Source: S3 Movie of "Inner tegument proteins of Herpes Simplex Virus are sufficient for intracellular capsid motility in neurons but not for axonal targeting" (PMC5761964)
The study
The authors infect epithelial cells and cultured mouse sensory neurons with HSV-1 strains lacking single viral proteins, and ask what these proteins do in the movement of capsids inside cells and their delivery to axons.

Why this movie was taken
It is one of a set comparing the parental strain with three deletion strains in Vero cells (monkey kidney epithelial cells). Here the virus is HSV1(17+)Lox-CheVP26-ΔUL37, which cannot make the inner tegument protein pUL37. The small capsid protein VP26 carries mCherry, so capsids fluoresce. Only this channel is shown, inverted, so signal is dark on a light background. Nuclear capsid fluorescence was removed before automated tracking. Coloured lines are tracks of individual capsids; an open circle marks the front of each track. Confocal imaging, 8 to 10 h after infection, 10 pfu/cell, 5 images per second for 48 s. Single panel, printed clock, scale bar 5 µm.

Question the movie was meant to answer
How do cytoplasmic capsids move in epithelial cells when pUL37 is absent?

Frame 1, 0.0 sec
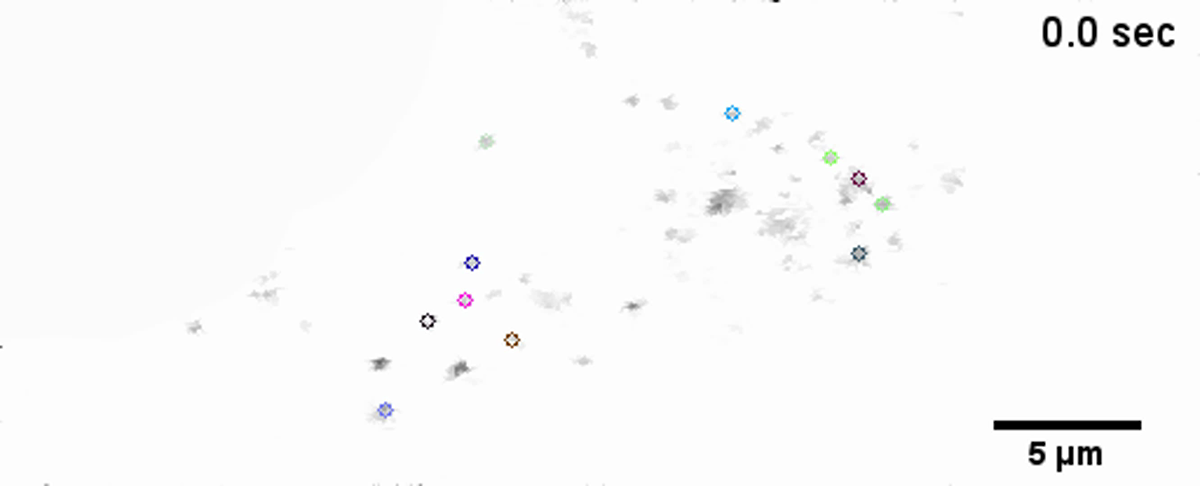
This Vero cell is 8 to 10 h into HSV-1 infection, late enough for progeny capsids made in the nucleus to have reached the cytoplasm, where the mCherry-VP26 in their shells reports their position. The smooth-edged blank area is probably the nucleus, whose capsid signal was removed. Normally, a capsid that exits the nucleus carries or gathers inner tegument, mainly pUL36 and its partner pUL37. It can then engage dynein and kinesin motors, travel along microtubules and reach the trans-Golgi or endosomal membranes that envelop it. In other studies, capsids lacking pUL37 failed to associate with trans-Golgi vesicles, and they aggregated in one cell type but stayed dispersed in another (PMC3066548). This experiment asks whether they can still make long, directed runs, or are left with short, random displacements.

At time zero, capsids have already reached the cytoplasm without pUL37, so nuclear exit does not strictly require it. They lie as scattered puncta, a smaller set mostly about 3 to 6 µm from the nuclear border and many more in a looser group roughly 9 to 16 µm away. A capsid is only about 125 nm wide, so patches of a micrometre or more probably hold several capsids, perhaps aggregated, though crowding could look the same. Eleven particles carry tracking circles, but with no paths drawn yet, their motility cannot be judged.

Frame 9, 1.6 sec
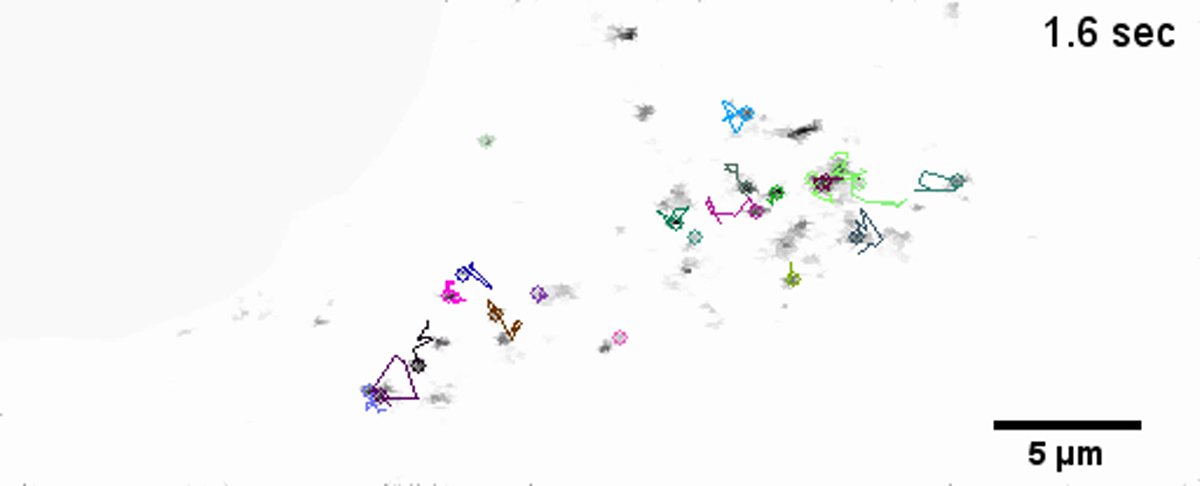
Over these 1.6 s, the capsids without pUL37 jostle in place rather than travel. Most tracks fold back on themselves within about 1 µm, both in the outer group and nearer the nucleus, and one isolated capsid about 3 µm outside the nuclear border hardly shifts. Even paths that reach about 1.5 µm turn sharply or return toward their start. This looks like diffusion in a crowded cytoplasm, or brief motor engagements that fail before producing a run; a capsid tethered to a structure could also explain the near-stationary one.

The longest straight segments are weak evidence for transport. Several cover 1 to 1.5 µm in a single 0.2 s step, or roughly 5 to 7 µm/s, faster than dynein or kinesin usually carries cargo, so the tracker has probably linked neighbouring capsids in places. New tracks appear mid-interval, probably as capsids enter focus or become separable. So far, no capsid makes a sustained run, but 1.6 s is too short to rule one out.

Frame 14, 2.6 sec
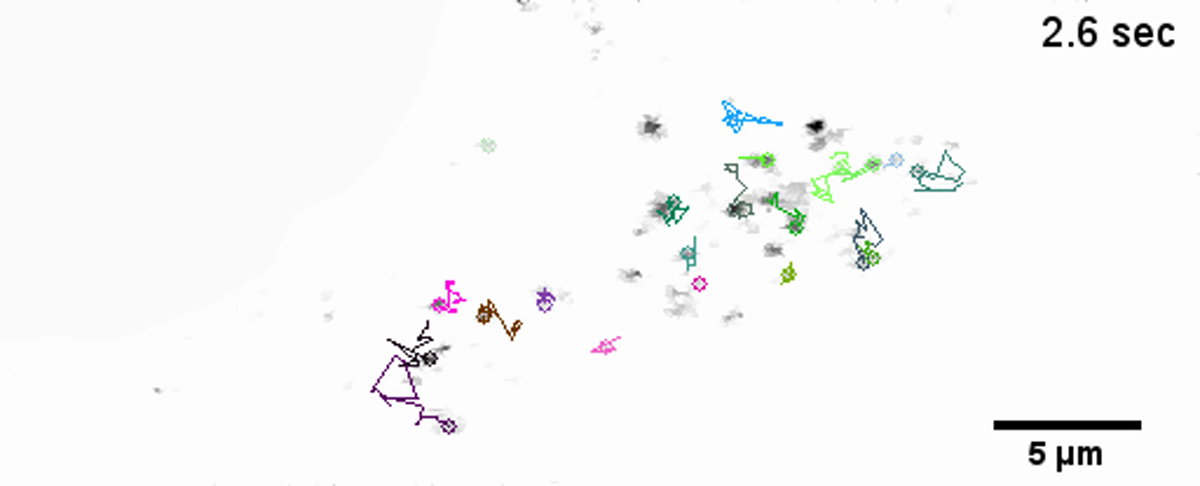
Capsids lacking pUL37 still show mostly short, undirected movement, now with one possible exception. At the upper edge of the outer group, a capsid shifts about 1.2 µm away from the nucleus in roughly 0.6 s, with a pause partway. That pace is within reach of a microtubule motor, so it could be a brief engagement, but it stalls and its track then snaps back near its start in a single step. That return is too fast for ordinary motor transport, so tracker relinking is likely. In either case, it does not become a sustained run.

Near the nucleus, the largest apparent displacement begins with a jump of about 1.5 µm in 0.2 s to where another capsid signal already lay, again suggesting mislinking; afterwards the particle only creeps. Other capsids stay within about a micrometre, consistent with confinement by crowded cytoplasm, aggregation or tethering. Several tracks end, probably as capsids leave focus or merge with neighbours' signal, so longer runs could be missed.

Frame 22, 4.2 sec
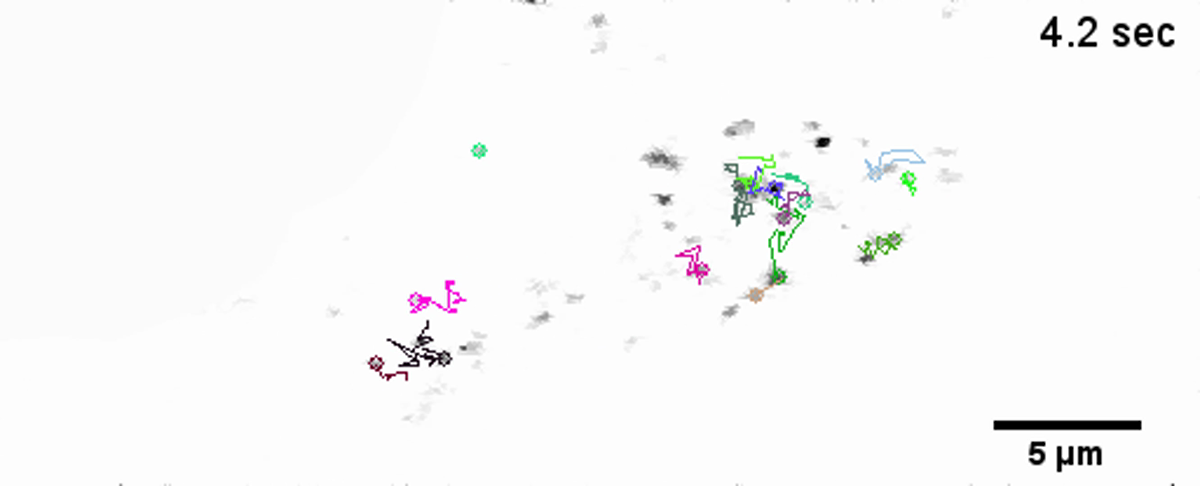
Capsids lacking pUL37 still make no sustained run, and the best candidate for one now looks like tracker error. In the outer group, one track seems to head about 1.9 µm in a fairly straight line over 0.8 s, a motor-like 2 to 3 µm/s. However, it ends beside a capsid already sitting there, while a punctum near its origin is soon retracked. A neighbouring track then leaps more than 1 µm in 0.2 s onto that punctum, which points to swapped identities.

The more credible movement is small. Between the outer group and the nucleus, a lone capsid shifts about 1.3 µm outward, slows and stalls before its track ends, perhaps after a brief motor engagement or a random excursion. The upper-edge capsid darts about 1.5 µm toward the nucleus and comes back, weakening the earlier hint of outward transport. Most others remain confined to about a micrometre.

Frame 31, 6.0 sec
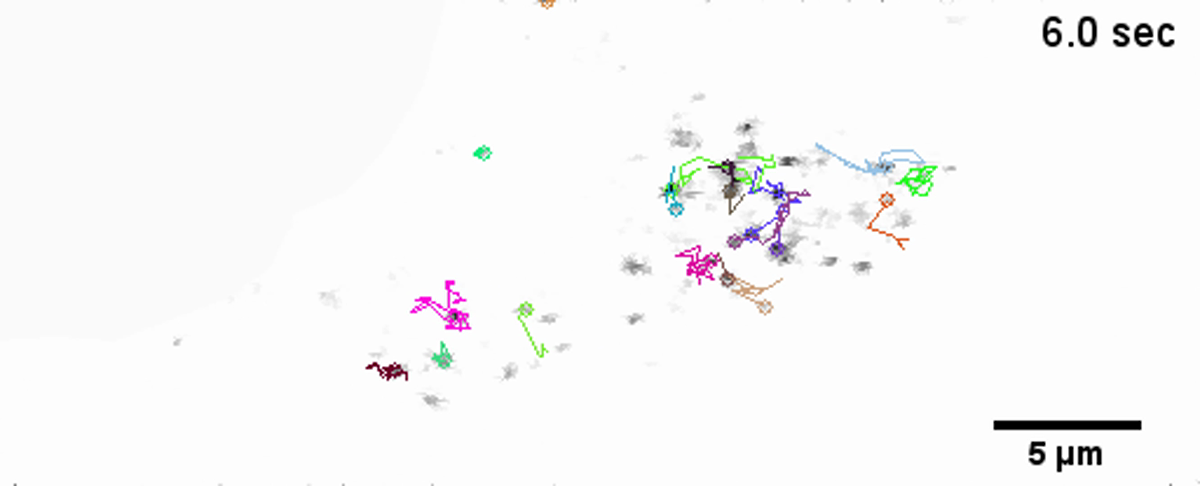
About half of the capsids without pUL37 that can be followed remain caged: as their tracks lengthen, they fill in the same patch instead of spreading. The compact tracks at the outer and nucleus-facing sides of the outer group stay within about 1.3 µm, and the isolated capsid about 3 µm outside the nucleus shifts barely 0.3 µm in 1.8 s. Free diffusion should widen with time, so for these capsids trapping in crowded cytoplasm, aggregation or tethering is favoured; the others wander further, though without holding a direction.

The best candidate for transport is an outer-group capsid whose track arcs about 2 µm toward the nucleus within 0.8 s, then turns and dithers. This could be a brief dynein engagement; during entry of alphaherpesviruses, pUL36 can tether capsids to dynein-dynactin (PMC5749899), so pUL37 loss need not abolish every pull. A switch to a neighbouring capsid is equally possible. The upper-edge track's 2 µm leap and quick return is mislinking, since it lands near a bright capsid already there. Two new tracks make steps of 1 µm or more, too brief to show sustained runs.

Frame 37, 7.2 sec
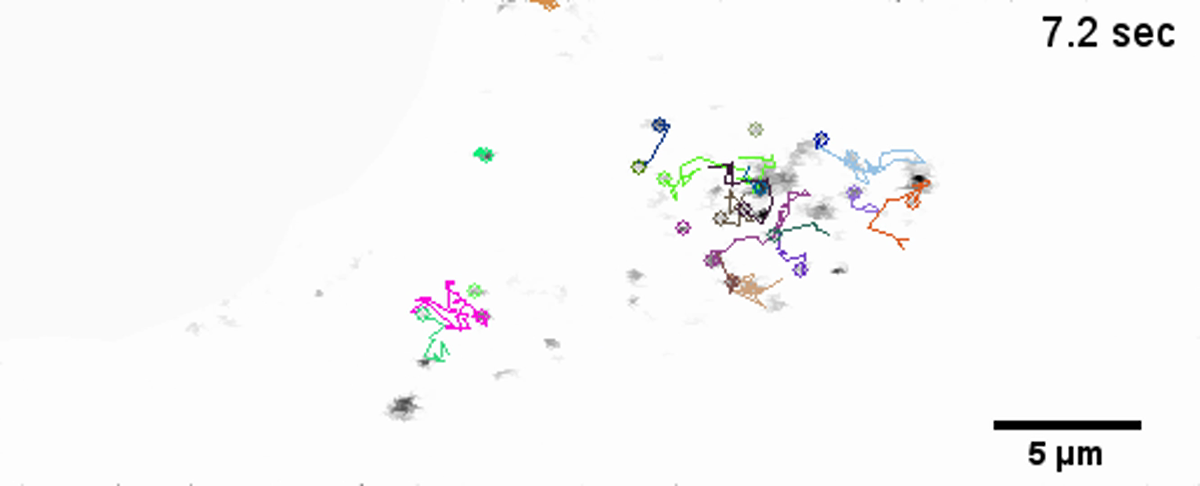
Capsids lacking pUL37 still do not travel far together, but one near the nucleus now gives a better hint of motor engagement than the earlier candidates. It advances about 1.6 µm over 1.2 s in successive small shifts, a pace a microtubule motor could produce. Yet its path kinks, and a punctum remains near its start, so a random excursion or a track switch is also possible.

The quicker moves in the outer group look less like transport. One track leaps about 1.3 µm in 0.2 s, and a new track immediately opens where it had been; a dark curved path also steps onto a capsid that was already there.

Meanwhile the isolated capsid about 3 µm from the nucleus stays put, and one on the nucleus-facing side of the outer group shifts only about 0.2 µm overall, which supports tethering or caging. Several compact tracks end, but strong signal appears beside one endpoint, so lost tracking need not mean a departed capsid.

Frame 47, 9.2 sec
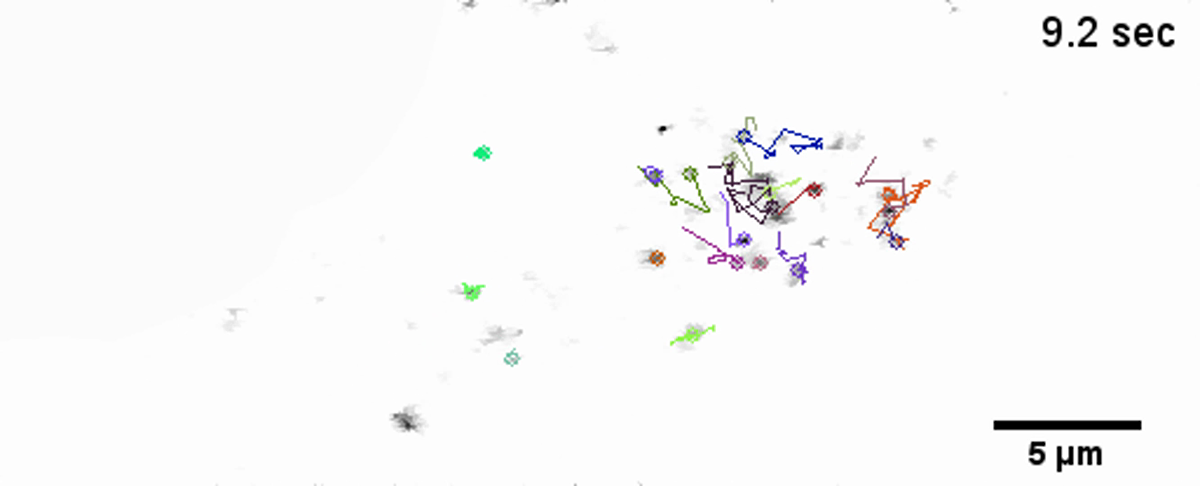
Capsids without pUL37 still reverse rather than travel, and the near-nuclear candidate from the last note now counts against sustained transport: it turns back by more than a micrometre, dithers and is lost. Below the outer group, a newly tracked capsid shows a similar pattern. It slides about 1.4 µm toward the nucleus in 0.6 s, a motor-like pace, then retraces roughly half. A brief motor engagement followed by release or reversal would fit, as would a random excursion.

The largest net shift, about 2.6 µm toward the nucleus over 2 s along the upper edge of the outer group, zigzags and pauses while capsid signal persists near its start, so track switching is likely. Another track jumps 1.3 µm off a punctum that stays put and is promptly retracked.

The isolated capsid about 3 µm from the nucleus has now kept within about half a micrometre of one spot for most of the 9 s since the movie began, and another nearer the inner group barely moves, consistent with tethering or caging. The large near-nuclear patch dims and returns almost in place, probably by drifting through focus.

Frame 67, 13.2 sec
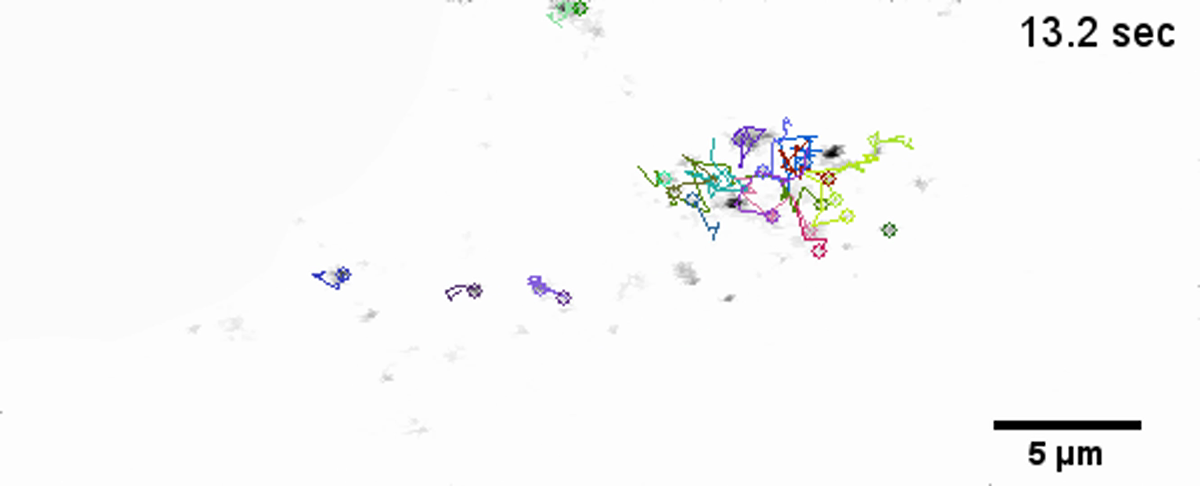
Capsids lacking pUL37 still cover ground mainly by shuttling back and forth. The clearest example lies between the outer group and the nucleus, where few neighbours confuse the tracking: one capsid moves about 1 µm outward, returns, then goes out again within 2 s. Brief, alternating motor engagements or diffusion in a confined space would both fit. A capsid on the nucleus-facing side of the outer group stays within roughly half a micrometre for over 3 s, strengthening the case for caging or tethering. The isolated capsid about 3 µm from the nucleus is a stronger case: its track ends at 10.4 s without having left its spot, and weak signal keeps reappearing there afterwards, as if the capsid stayed while drifting through focus.

The best transport candidate starts at the outer edge and heads about 2 µm toward the nucleus in 0.8 s, a dynein-like pace. However, it bends sharply on entering the crowded group, where it may have switched capsids, and no longer run follows.

Other long lines are less credible. Along the group's lower side, one track takes a neighbour's place, that neighbour's track takes the next, and the last is displaced: serial mislinking rather than travel.

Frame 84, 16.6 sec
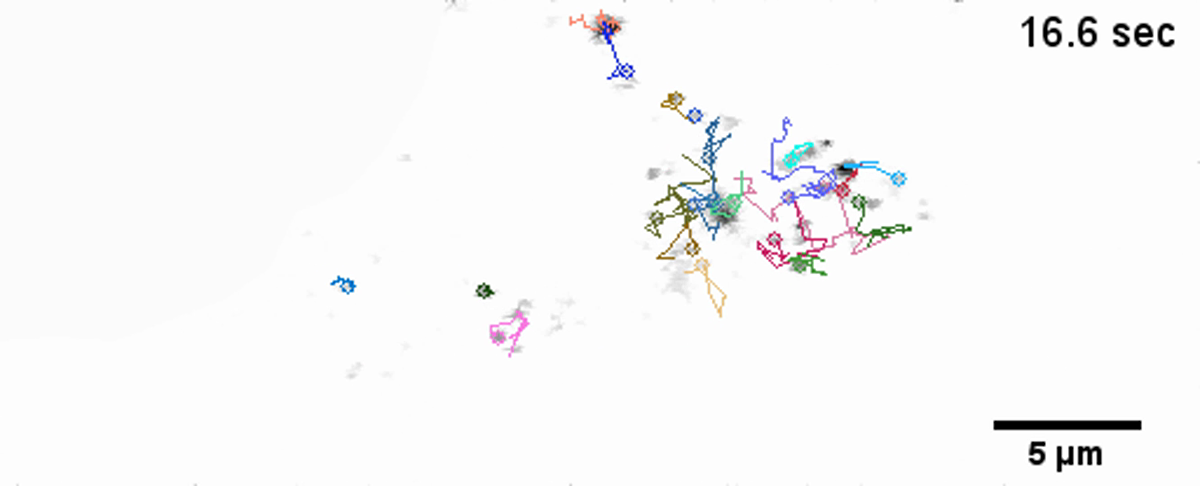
Capsids without pUL37 still reverse within a second or two instead of making a lasting run, now even where few neighbours confuse the tracking. Between the nucleus and the outer group, one capsid swings back and forth within about 1.5 µm for over 2 s. Below the outer group, another moves about 1.5 to 2 µm outward and returns within 1.2 s. Brief pulls by opposing motors or confined diffusion would both fit.

The best transport candidate, in the outer group, moves about 1.3 µm away from the nucleus over 1.2 s, perhaps a short kinesin engagement. Its last leap of similar length lands where a neighbour had been, and it then turns back.

A 3 µm sweep along the nucleus-facing side of the group is probably mislinking: it reaches a capsid patch already there, which another track had just jumped off. About 2 µm outside the nuclear border, a capsid is lost and retracked almost in the same place, consistent with tethering.

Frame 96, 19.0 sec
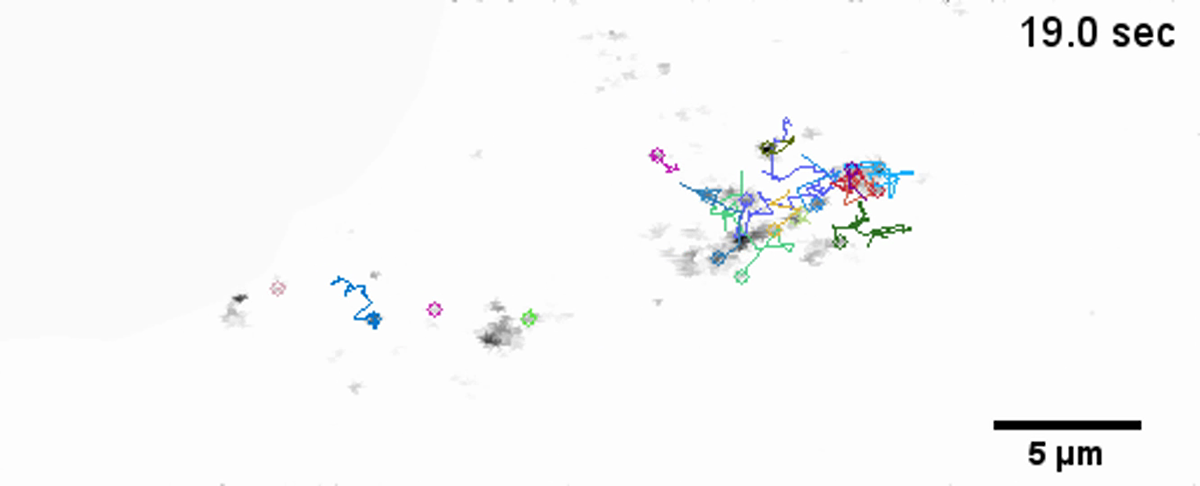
Capsids lacking pUL37 still make no sustained run, but one near the nucleus now wanders outward by about 1.3 µm over 2.4 s in small, zigzag steps. With few neighbours to confuse tracking, this is more believable than most long lines. If it is the capsid I called tethered there, that tether was temporary or loose. Its irregular path and modest average pace suggest slow diffusion or drift of its surroundings, though weak, interrupted motor pulls could also fit.

In the outer group, capsids at the outer side jostle within about a micrometre, consistent with caging. One capsid's apparent move of about 1 µm across the group reverses within 0.4 s. Another track leaps about 2 µm in 0.4 s, probably by changing capsids.

Farther toward the nucleus, a track reaches a neighbouring patch and is lost, yet the patch persists nearly in place, perhaps as an aggregate. A new patch at the nuclear edge probably came into focus; its abrupt appearance does not demonstrate nuclear exit.

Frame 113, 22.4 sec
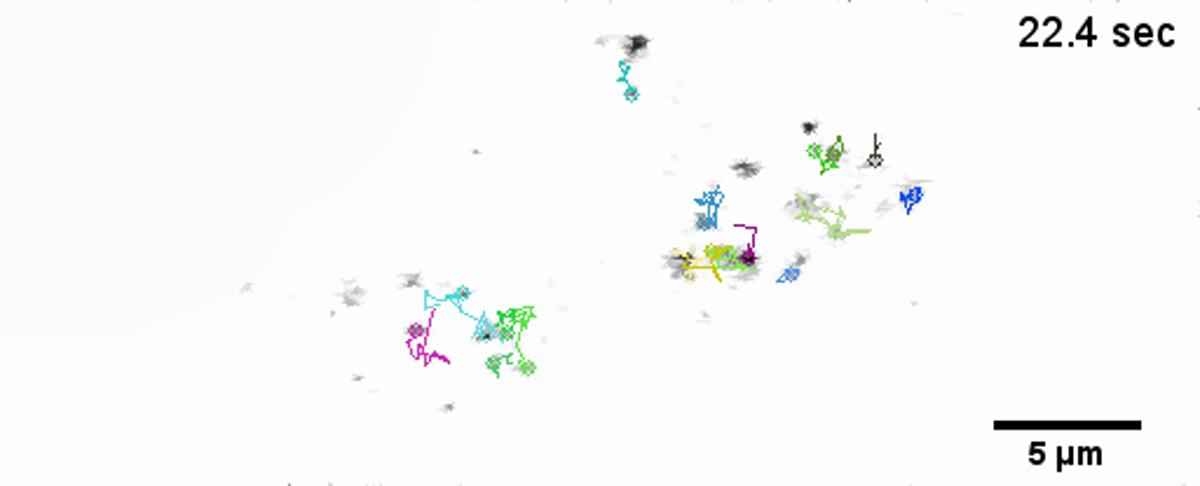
Capsids lacking pUL37 can cover a few micrometres but still give the ground back. The near-nuclear wanderer returns about 2 µm, to its starting area or slightly past it, within 1.2 s, then is lost. That quick return makes my earlier slow drift of its surroundings less likely and better fits a confined excursion or a short motor pull.

The best new candidate lies between the nucleus and the outer group: a track heads outward about 3 µm in 1.2 s, a motor-like pace, then comes back more than halfway. A kinesin pull followed by dynein is possible, but the turning point abuts a tracked capsid patch, so identities may have switched.

The nuclear-edge track's 2 µm jump back in 0.4 s is probably mislinking. New tracks at the outer edge and above the outer group stay within about a micrometre, consistent with caging. About 3 µm from the nucleus, an untracked capsid brightens at 19.8 and again at 22.4 s, within about half a micrometre of where the still capsid sat at the start, so that one is probably held there. The group now resolves into separate foci as many tracks end, perhaps through regrouping or focus changes rather than export.

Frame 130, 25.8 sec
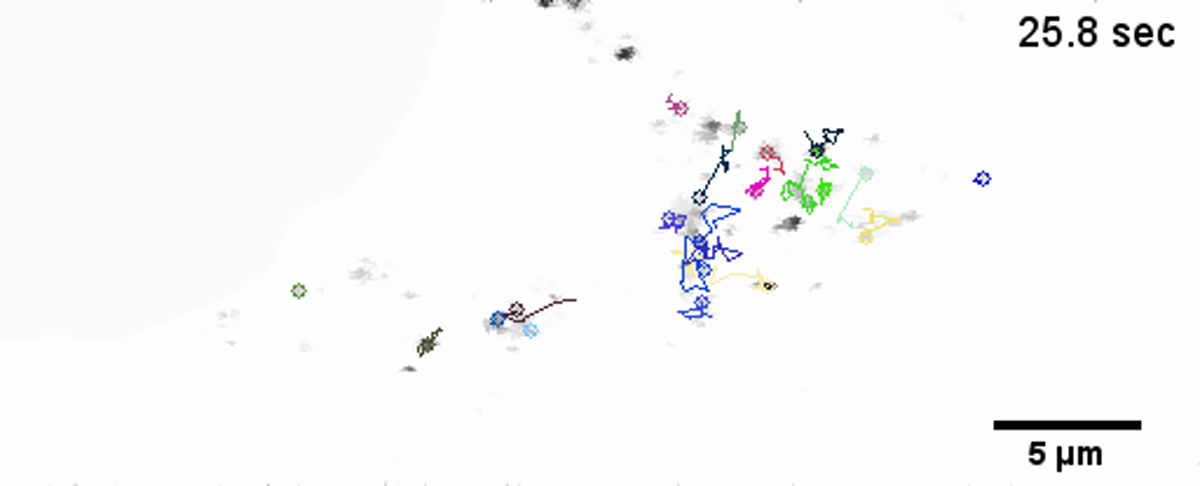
Capsids lacking pUL37 may still get a short motor pull, but nothing here requires one and it does not last. The best example lies in the sparse gap between the groups: one track moves about 2 µm toward the nucleus in 0.6 s, then stalls for the rest of the interval beside the near-nuclear patch. About half of that distance is a single step of 1.1 µm in 0.2 s, or about 5.5 µm/s, faster than dynein usually carries cargo. Because a punctum also appears just outward of its start and capsids already occupy its endpoint, a track switch is at least as likely as a dynein pull.

Other long lines persuade less. Low in the outer group, a track moves about 1.5 µm outward in 0.6 s and then sits still, but it stops where another tracked capsid had just been and that track vanishes, so it probably inherited the neighbour. At the outer side, a sweep of about 2 µm toward the nucleus reverses slightly and is lost.

Meanwhile, one capsid in the outer group stays within roughly a micrometre for nearly 3 s, consistent with caging. Bright capsids above the group shift untracked, so the tracks do not sample every capsid.

